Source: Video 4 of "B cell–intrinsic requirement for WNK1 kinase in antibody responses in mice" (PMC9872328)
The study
The authors delete Wnk1 in mouse B cells with tamoxifen-inducible Cre and test adhesion, migration, activation and work with T cells, in culture and in living mice.

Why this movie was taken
To watch B cells and T cells together early after immunisation. Mice were immunised in the hock with HEL-OVA in alum plus LPS; 18 h later they received, intravenously, B cells with the HEL-specific MD4 receptor and OVA-specific OT-II CD4+ T cells. About 24 h later the draining popliteal lymph node (pLN) was filmed by two-photon intravital microscopy at the border of B cell follicle and T cell zone. Blue: control B cells (CMAC dye). Red: WNK1-deficient (KO) B cells (CMTMR dye). Green: GFP OT-II T cells. Polyclonal T cells were also transferred but are not shown. Open arrowheads point to control B cells, filled ones to KO. A title card opens the file; a wider part (scale bar 20 µm) precedes a magnified part (10 µm). One image every 30 s, about 30 min; clock in min:s.

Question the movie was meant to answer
How do control and KO B cells behave with respect to OT-II T cells, and for how long are they in contact?

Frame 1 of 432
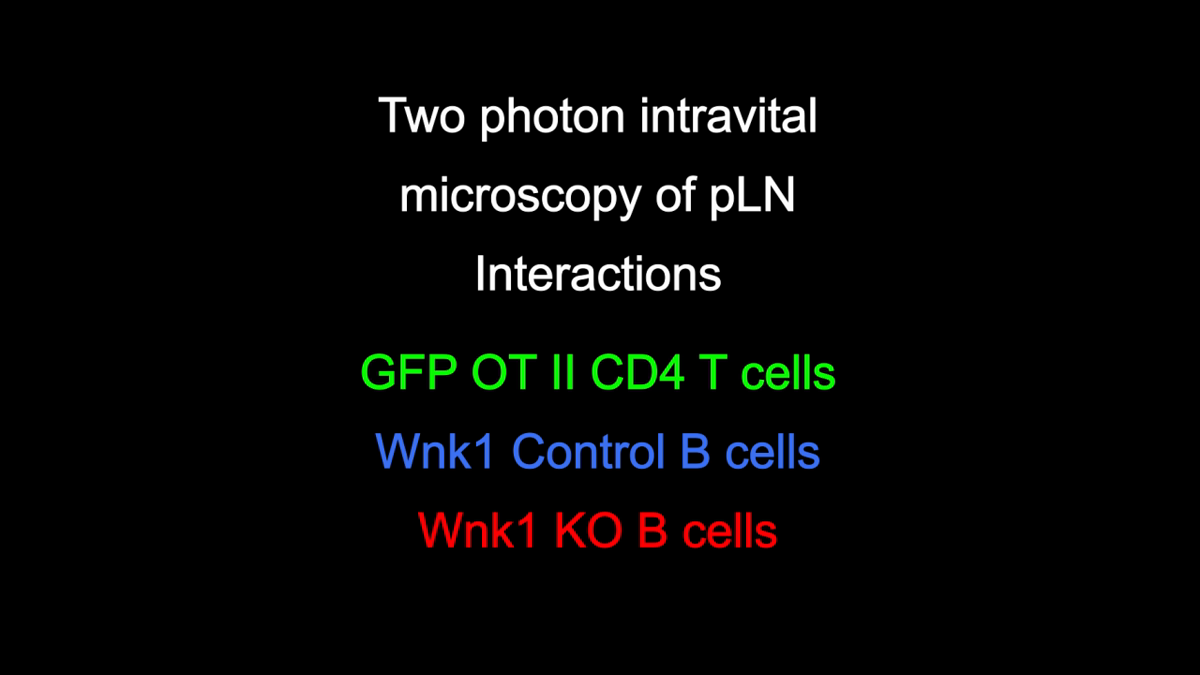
The system is the first meeting of B and helper T cells in a lymph node draining an immunisation site. MD4 B cells bind HEL through their receptor, internalise the linked HEL-OVA and can present OVA peptide on MHC class II, the ligand that OT-II CD4+ T cells recognise. In other studies, antigen-engaged B cells raise CCR7 and move toward the T zone, while T cells primed by dendritic cells move toward the follicle. Cognate pairs then hold on through the TCR, LFA-1–ICAM-1 and SLAM-family receptors, often migrating together with the B cell leading, while CD40L and cytokines license the B cell to divide and differentiate.

WNK1 is a kinase known for controlling ion transport, and in T cells it has been reported to restrain integrin adhesion and support chemokine-driven migration. Its loss could therefore alter how B cells find T cells, how long they stay, or both. Control (CMAC) and KO (CMTMR) B cells share one node and the same GFP OT-II T cells, so differences between them should mostly reflect the B cells themselves.

This opening card names only the three populations, so no cell behaviour is visible yet. About a day after transfer, antigen-engaged B cells have probably reached the border and begun meeting T cells.

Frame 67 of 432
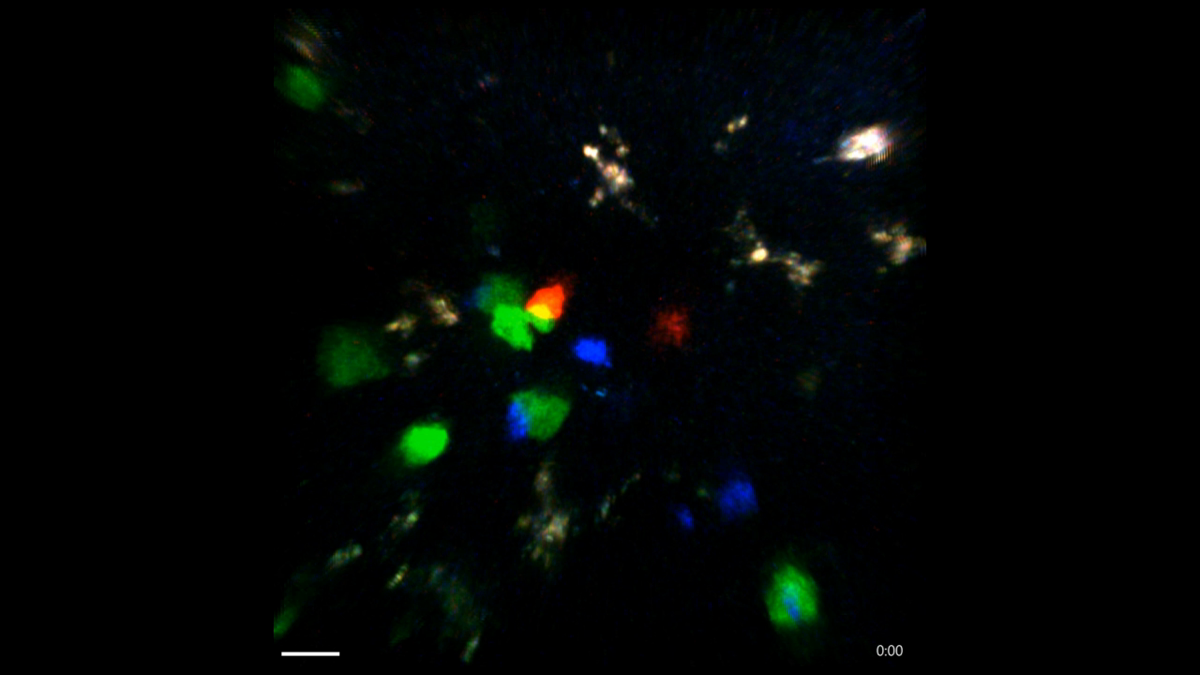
B cells of both genotypes are already beside OT-II T cells when the clock starts, so losing WNK1 does not stop a B cell from reaching the border and touching a helper. One CMTMR-labelled KO cell overlaps a T cell within a small T cell cluster. A CMAC-labelled control cell lies broadly against a T cell just below, and two more control signals coincide with T cells, one at the cluster's far side and one away near the edge. Other control cells and a second KO cell have no T cell partner. Overlap in depth could mimic contact, so only shared movement or persistence will show true conjugates, and so few cells cannot give a frequency.

By this view's scale bar the paired T cells measure about 17–20 µm and the KO B cell about 14 µm, larger than expected even for activated lymphocytes. The bar probably overstates distances at this depth, so size alone does not show that these T cells are blasts, although dendritic cell priming makes that likely. The granular, branched cells fluorescing in every channel are probably autofluorescent resident macrophages or other phagocytes.

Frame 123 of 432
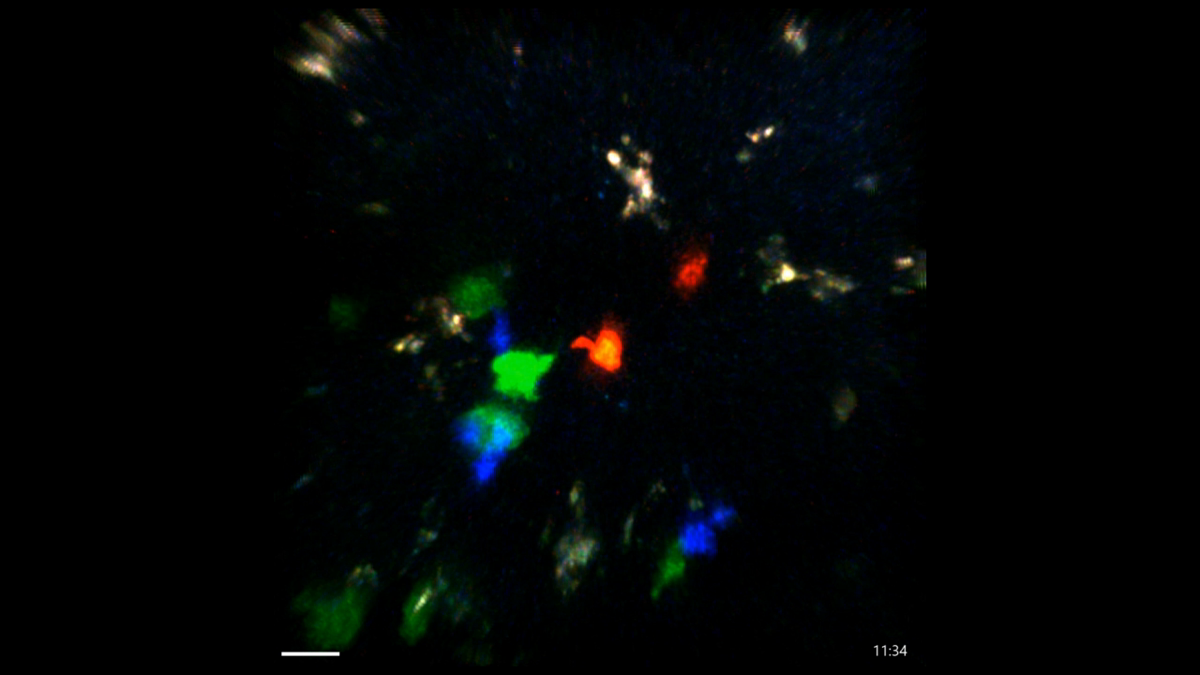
Shared movement now separates real conjugates from chance overlap. The control B cell below the cluster stays with its T cell for most or all of the 11.5 min, shifting around its surface, so the adhesion holds while the interface remains mobile. The control–T cell pair near the edge also travels together for at least 5.5 min, until it leaves the field. The KO cell keeps a small T cell through 9:33; that T cell then slides out, hangs on at 10:33, is clear by 11:03 and joins the bright T cell, while the KO cell keeps out a thin process. Losing WNK1 therefore does not prevent a contact lasting about ten minutes, probably held by TCR–peptide–MHC and integrin bonds.

Other control cells are more mobile: one overlaps the KO cell briefly at 1:30. By 11:34 several control signals crowd the lower T cell, and a nearly stationary control cell has been reached by a T cell. The second KO cell moves slowly and stays unpartnered, and a third, dim KO cell near the edge is alone for the 3 min it is visible. So few KO cells cannot establish a motility or pairing defect.

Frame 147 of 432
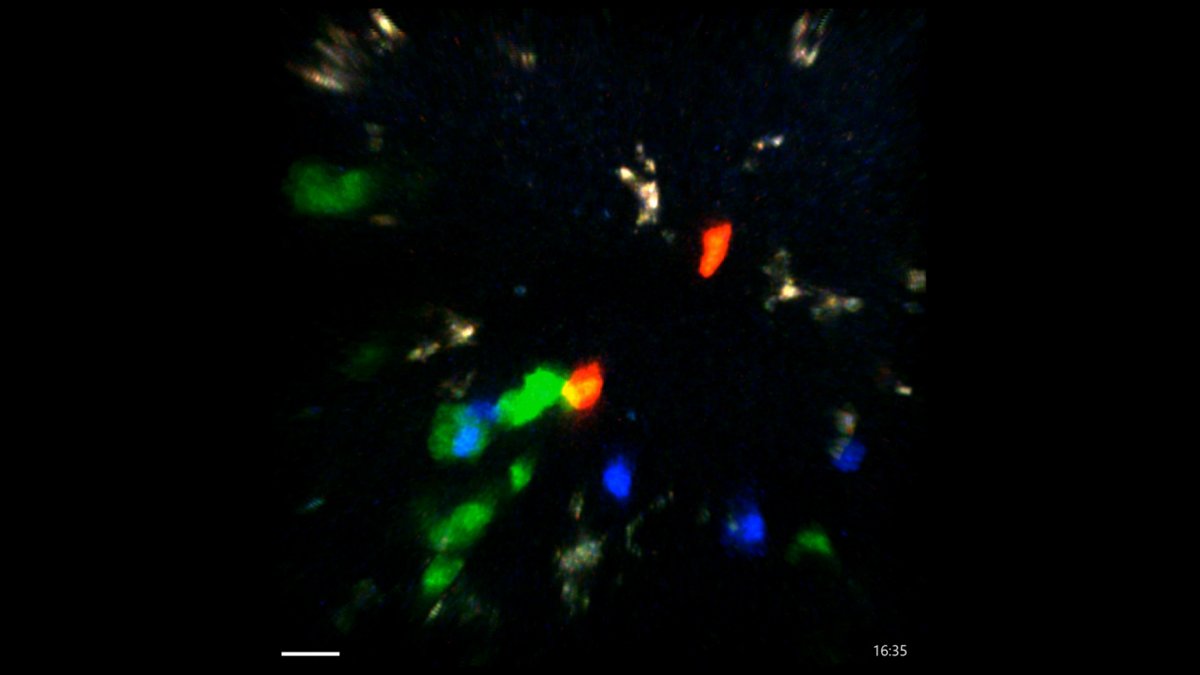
B and T cells are sampling each other here, and only some encounters hold. The KO B cell gains a second T cell contact: its thin process shortens and it shifts toward a bright T cell, to which another T cell has joined; a narrow gap remains at 15:35, and they touch by 16:05 and overlap at 16:35. WNK1 loss therefore does not prevent a new contact, and the KO cell covers much of the distance itself. Its earlier small partner had merged with this T cell group, so it could be meeting the same cell again.

The control B cell on the lower T cell still holds, probably the same cell for about 16 min. Another control cell slides around the bright T cell until it lies between two T cells, a mobile interface that lets B cells compete for help. By contrast, a T cell circles the slow control cell and slides off within 2–3 min, probably lacking enough peptide–MHC signal to stop, although it lingers close by. A control cell leaving the lower T cell loops round to end roughly 30–45 µm away after 5 min, depending on which of the movie's two scale bars is used. The second KO cell changes shape, moves several micrometres and stays unpartnered.

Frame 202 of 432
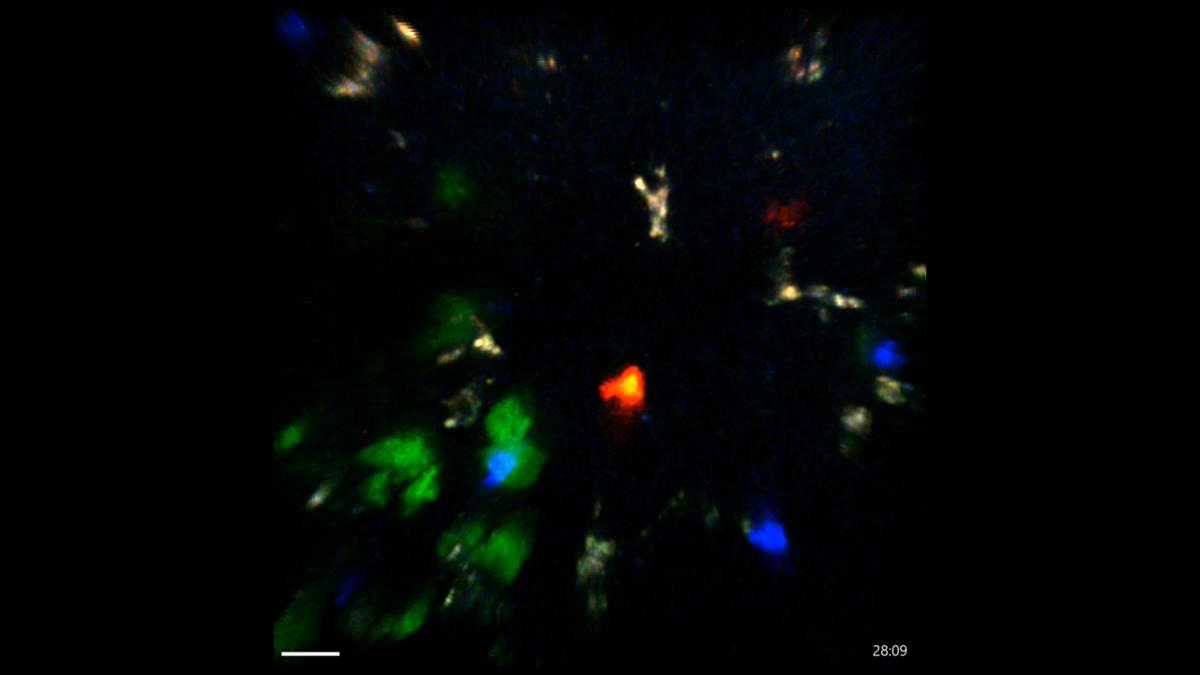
The KO B cell now loses its T cell while a control B cell keeps one. After overlapping broadly at 18:36 and 20:06, the KO–T interface narrows to one end of the T cell at 22:37, and a clear gap separates them by 24:07, giving roughly 7–8 min of contact. The T cell moves off while the KO cell stays nearly in place, so the T cell appears to end it, perhaps because peptide–MHC, co-stimulation or adhesion was too weak; this movie cannot say which. The KO cell's centre still shows GFP-channel signal afterwards, at the level it has whenever it is alone, so this is most likely spillover and overlap alone is poor evidence of contact.

A control B cell stays on the lower T cell to 28:09, shifting around its surface. It is probably the original partner, which would make about 28 min, but other control cells crowd that T cell around 11:34 and 18:06, so identity is not certain. By 28:09 a second T cell, probably the one that left the KO cell, lies against that pair. Other control contacts are brief: one cell touches the KO–T pair around 18:36 and leaves, and another departs the lower T cell and then runs alongside small T cells until about 22:07. The second KO cell stays unpartnered and dims, probably moving deeper. One followed KO cell suggests, but cannot establish, shorter KO contacts.

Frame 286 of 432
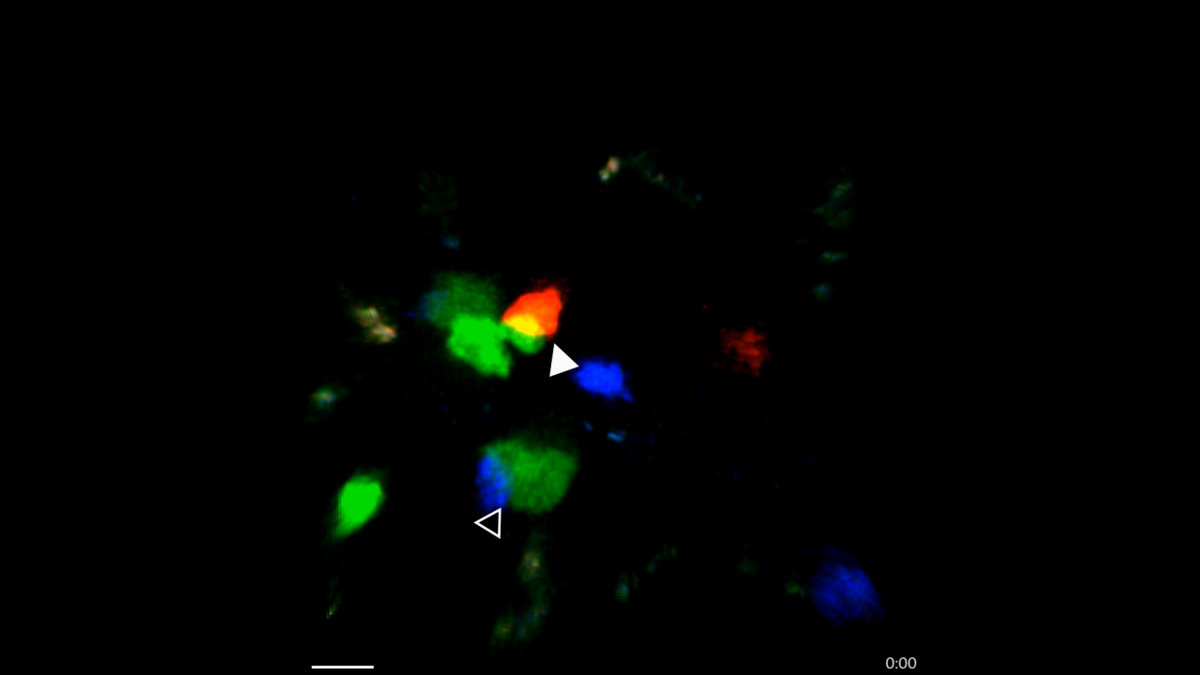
The clock is back at zero, and the arrangement of cells matches the opening of the wider view. This is the same set of encounters magnified: the KO B cell has not regained its T cell, and these pairs are not independent repeats. The two scale bars disagree by about 1.4-fold, and this one gives the more plausible lymphocyte sizes, so distances from here on follow it.

At this scale the two marked contacts differ in shape. The control B cell is flattened along one side of a T cell about 12–14 µm wide, with an interface nearly 10 µm long, as expected if adhesion and receptor engagement spread the two membranes together. The KO B cell, about 9–10 µm across, overlaps a small GFP lobe at one end. That lobe continues beyond the B cell, which makes a real T cell partner more likely than spillover signal, but here alone it could be a separate T cell or a process of the bright T cell beside it. Such a narrow contact could be weaker, or simply seen from another angle. A control B cell close by has no partner, so being near T cells is not enough for pairing.

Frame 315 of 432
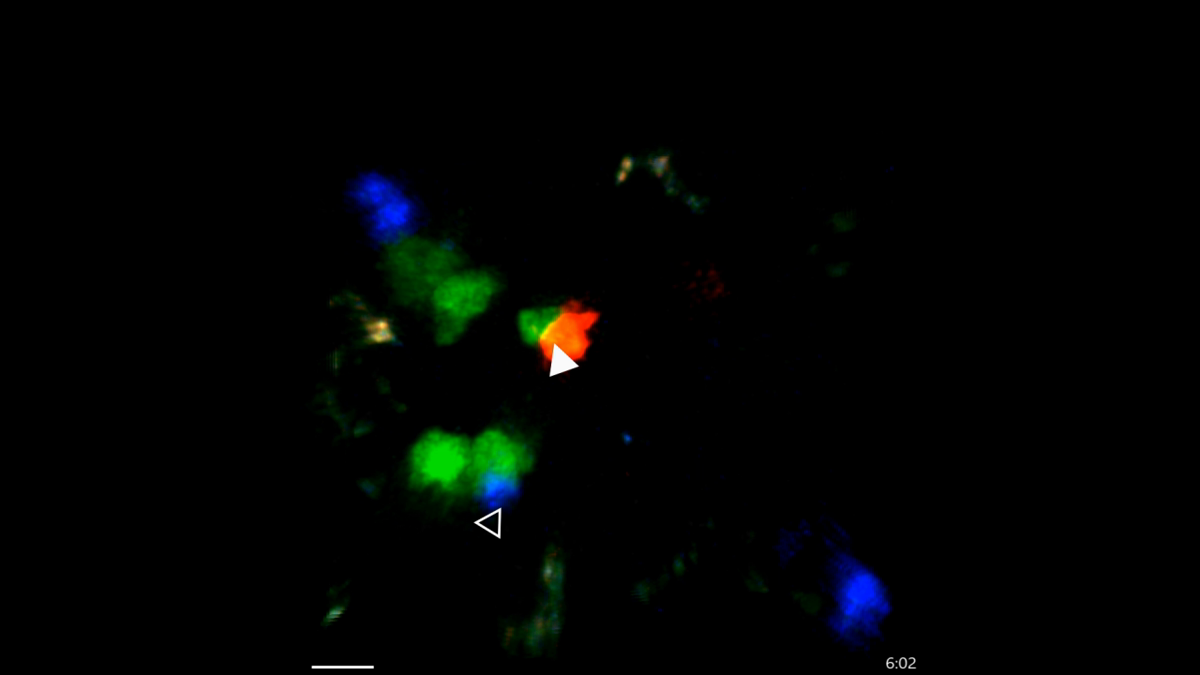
Both cognate pairs hold for these 6 min while their interfaces rotate, so adhesion here keeps the cells together without locking them in place. The small GFP lobe on the KO B cell proves to be a separate T cell: it stays attached, shifting from one end of the B cell round to the other and then to its side, while the bright T cell backs away and a gap opens. By 3:01 their interface spans most of the KO cell's width, which weakens my suggestion of a narrow contact. The KO cell keeps extending small protrusions but travels little.

The control B cell likewise moves around its T cell, ending on its underside. A second T cell reaches the pair by 6:02 without displacing it, perhaps sampling the same B cell.

An unpaired control B cell brushes past the KO cell and its T cell between about 1:00 and 2:30, then leaves, covering roughly 40 µm in 5 min. Its motility machinery is clearly active, so it probably met no signal strong enough to stop it. It joins another control cell beside a dim T cell at the cluster's edge, and from about 5:00 one of the two touches that T cell.

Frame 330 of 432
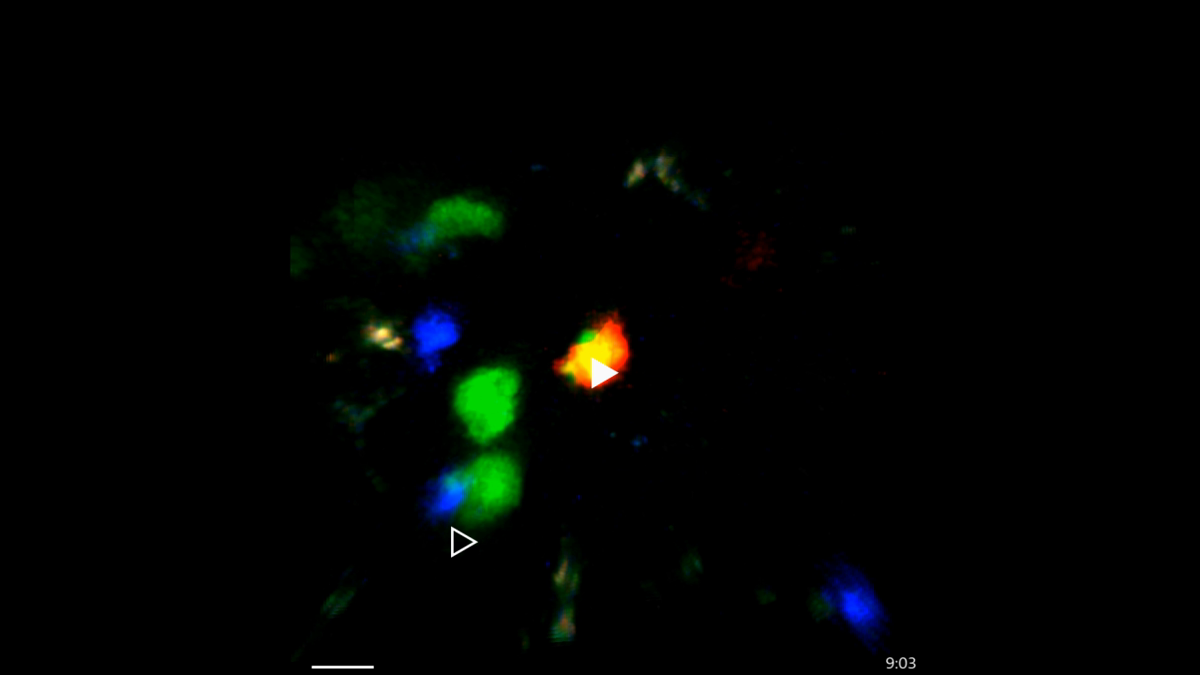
The KO B cell and its small T cell stay together, now for about 9 min, while the T cell slides across the B cell's face. Its GFP lobe shrinks at the flank between 8:02 and 9:03 as GFP signal within the KO cell's outline rises well above the level seen when it is alone, so the T cell has most likely moved above or below it. Depth overlap cannot show how broad the interface is. The KO cell still puts out thin processes but travels little.

The control B cell also moves around its T cell, from the underside to the opposite flank from its second T cell neighbour. That neighbour shifts around and mostly separates by 9:03 without taking the B cell, suggesting stronger adhesion or antigen recognition within the original pair.

Near the cluster's edge, the control B cell touching the dim T cell crosses right over it and emerges by about 8:00, a contact of some 3 min. It then crawls toward the lower conjugate at roughly 6–7 µm/min, so whatever it sampled did not stop it. A second, fainter control B cell takes its place on the dim T cell from about 8:30.

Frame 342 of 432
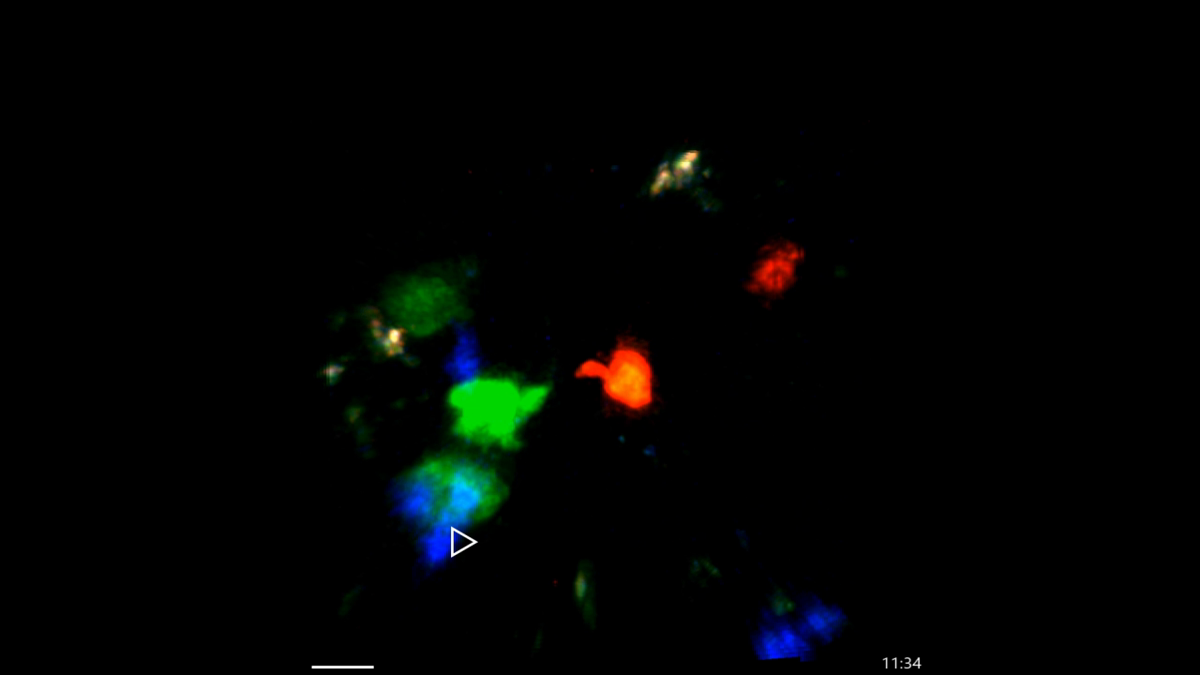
The KO B cell and its T cell now come apart, about 10–10.5 min into filming. The T cell slides out from behind the B cell, hangs on by a narrowing tip at 10:33, then is clear by 11:03 and joins the bright T cell. The KO body barely moves and keeps a thin process toward the departed cell, perhaps a last point of adhesion, so the T cell's motility probably pulled the interface apart.

The marked control pair holds, while a roaming control B cell slides along the bright T cell's flank and onto the pair's T cell. By 11:34 several control signals overlap there, making the original partner harder to follow.

Above them, the fainter control B cell travels with the dim T cell, near its front, for about 2.5 min in all. By 11:34 it reaches beyond that T cell and its tip meets the bright one, so it passes between helpers with little pause. Short contacts are therefore not unique to KO cells. The second KO cell brightens, probably entering the imaged depth, still unpartnered.

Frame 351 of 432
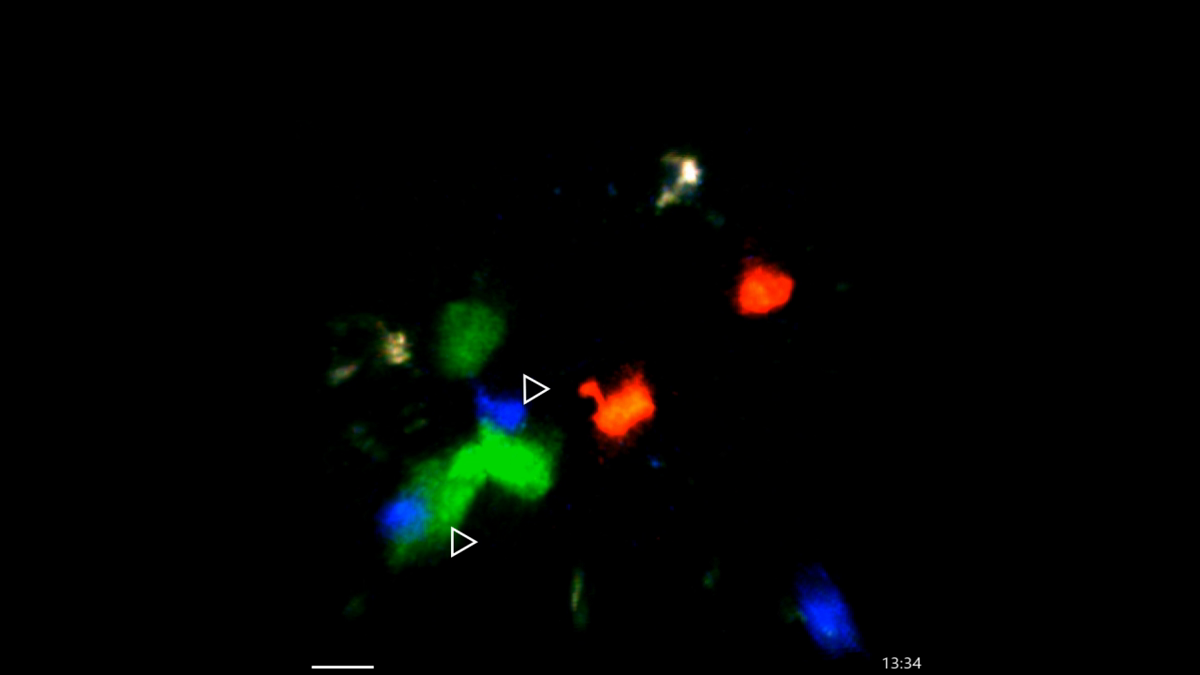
Control B cells keep testing T cells, and contacts with very different lifetimes now sit side by side. On the lower T cell, one control B cell stays on the outer flank throughout, while another slides off the underside, is clear of it by 12:34 and crawls away, as the wider view also shows. The flank cell's nearly unchanged position favours it being the original partner and the leaver being the recent arrival, though the crowding at 11:34 prevents certainty.

A second conjugate is probably forming above. The control B cell that had touched the bright T cell by a narrow end rounds up and overlaps it at 13:04, following it about 10 µm toward the lower T cell while keeping a short tail. That shape change suggests a stop signal and growing adhesion. Farther off, near the edge, a T cell overlaps the slow control B cell at 12:34 and has slid off it by 13:34; the wider view shows it remaining close by, so this is a brief contact rather than loss of focus.

Both KO cells remain unpartnered. The former partner keeps its process and changes shape but barely moves, so its cortex is active without much travel.

